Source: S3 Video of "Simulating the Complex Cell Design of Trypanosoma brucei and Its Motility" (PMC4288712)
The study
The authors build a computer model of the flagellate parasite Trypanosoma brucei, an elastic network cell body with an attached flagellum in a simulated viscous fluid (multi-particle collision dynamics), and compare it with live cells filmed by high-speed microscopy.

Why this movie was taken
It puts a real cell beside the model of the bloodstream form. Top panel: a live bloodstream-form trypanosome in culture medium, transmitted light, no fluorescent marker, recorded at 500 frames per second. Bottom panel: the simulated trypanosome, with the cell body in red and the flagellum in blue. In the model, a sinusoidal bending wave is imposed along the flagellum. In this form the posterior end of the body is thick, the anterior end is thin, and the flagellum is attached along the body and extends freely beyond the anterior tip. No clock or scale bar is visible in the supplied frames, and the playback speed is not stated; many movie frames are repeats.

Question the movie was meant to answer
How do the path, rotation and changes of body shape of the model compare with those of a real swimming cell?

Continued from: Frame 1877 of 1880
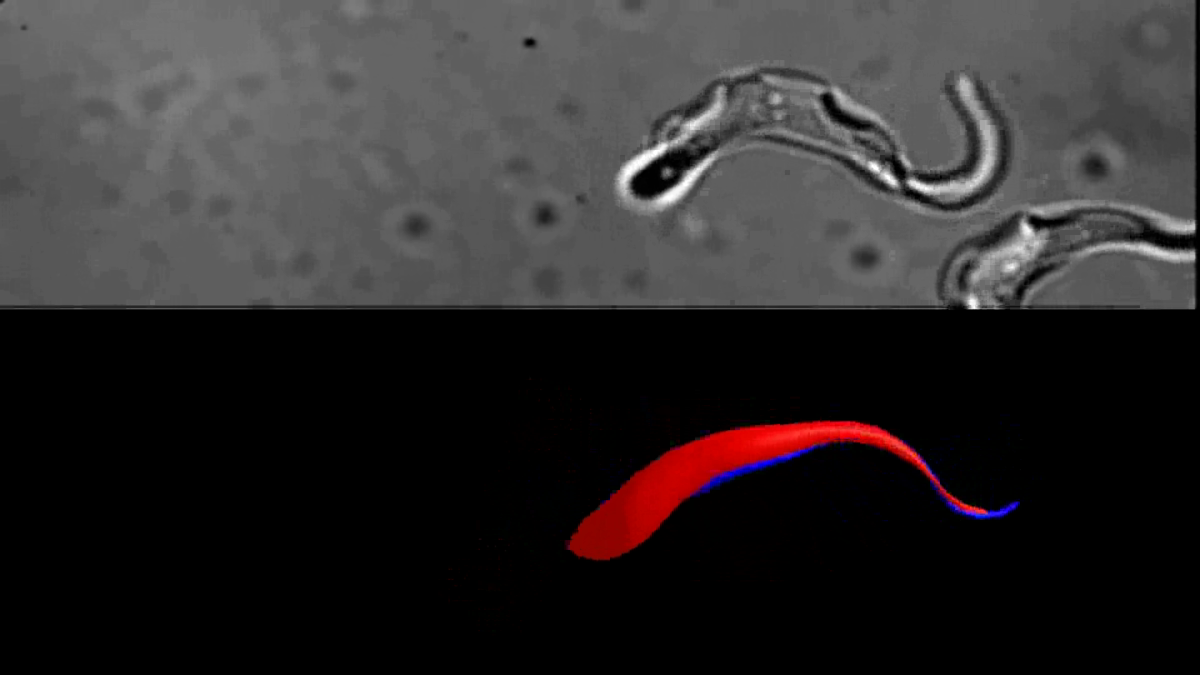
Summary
A trypanosome swims by sending bends along a flagellum attached to its elastic body. In both swimmers the bends ran from the anterior tip toward the base, as known for forward swimming. The exception was the live cell's opening hook, which left over the tip while the body made no headway (before about frame 70). After that the live cell beat about once every 58 movie frames and the model about once every 44. Each beat moved the cell only a short step, about 4% of a body length in the live cell and 3% in the model, so body shape changed far more than position. From frame 1 to 1877, both swimmers travelled flagellum-first by a little over one body length. Advance was fairly steady after the start, although folding and unfolding made the two ends seem to move unevenly.

The model also rolled. Its flagellum passed behind the body near frames 237, 725, 1093, 1497 and 1877, so one turn took about 400 movie frames, or about nine beats. Its bow opened and flattened with the roll, probably because a curved body was carried around, while flagellar bends added shorter deformations. The live posterior alternated between the two sides of the path, and its contrast reversed as it passed through focus, about every 350 movie frames once the beat was regular. The two changes were out of step, so the posterior probably circled rather than swung in one plane. That is about six beats per turn, close to the six to ten reported for forward-swimming cells (PMC3499580).

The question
The movie answers this largely. Path agrees well: both swimmers follow a fairly straight course with similar net progress (frames 1, 677, 1041, 1441, 1877), although the panels' relative scale and timing are not given. Rotation is clear in the model (frames 677, 725 and 897) and strongly supported in the live cell by its posterior (frames 897, 1041, 1281, 1441 and 1877). Counted per beat, which does not depend on playback, the live cell turns roughly 60 degrees and the model about 40. Handedness cannot be compared, because the face on which the live flagellum lies is not certain. Body shape agrees in its slow arching and tip-to-base bends, but the live anterior folds into tighter hooks and its posterior bends more sharply (frames 1, 725, 1877). An imposed wave on an elastic body therefore appears sufficient for the general swimming pattern, but not every deformation.

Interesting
1. The live posterior swings nearly to a right angle and holds its bend while the anterior keeps beating (frame 725). The body may have lasting curvature turned by rolling, or may be softer than modelled. I am moderately sure of the behaviour, not the cause. Three-dimensional imaging with a labelled flagellum, or altered microtubule-corset stiffness, could separate these.

2. A bright sinuous line crosses the live mid-body (near frames 190, 705, 1075, 1425 and 1780), and a dark band crosses it about midway between (near frames 480, 870, 1270 and 1570). This could be the attached flagellum seen on the near and then the far face, with contrast reversed by focus, or a travelling body fold. I favour the flagellum, with moderate confidence. Separate membrane and flagellar labels, imaged at high speed through depth, would tell.

3. The live cell stalls at the start, when its hook leaves over the tip, and then gains ground once bends run toward the base (frames 1 to 237). It may have just come out of a reversed or paused beat, but one event, possibly simple unfolding, leaves me unsure. Longer recordings that relate wave direction to the motion of the whole-body centre, beat by beat, would test it.

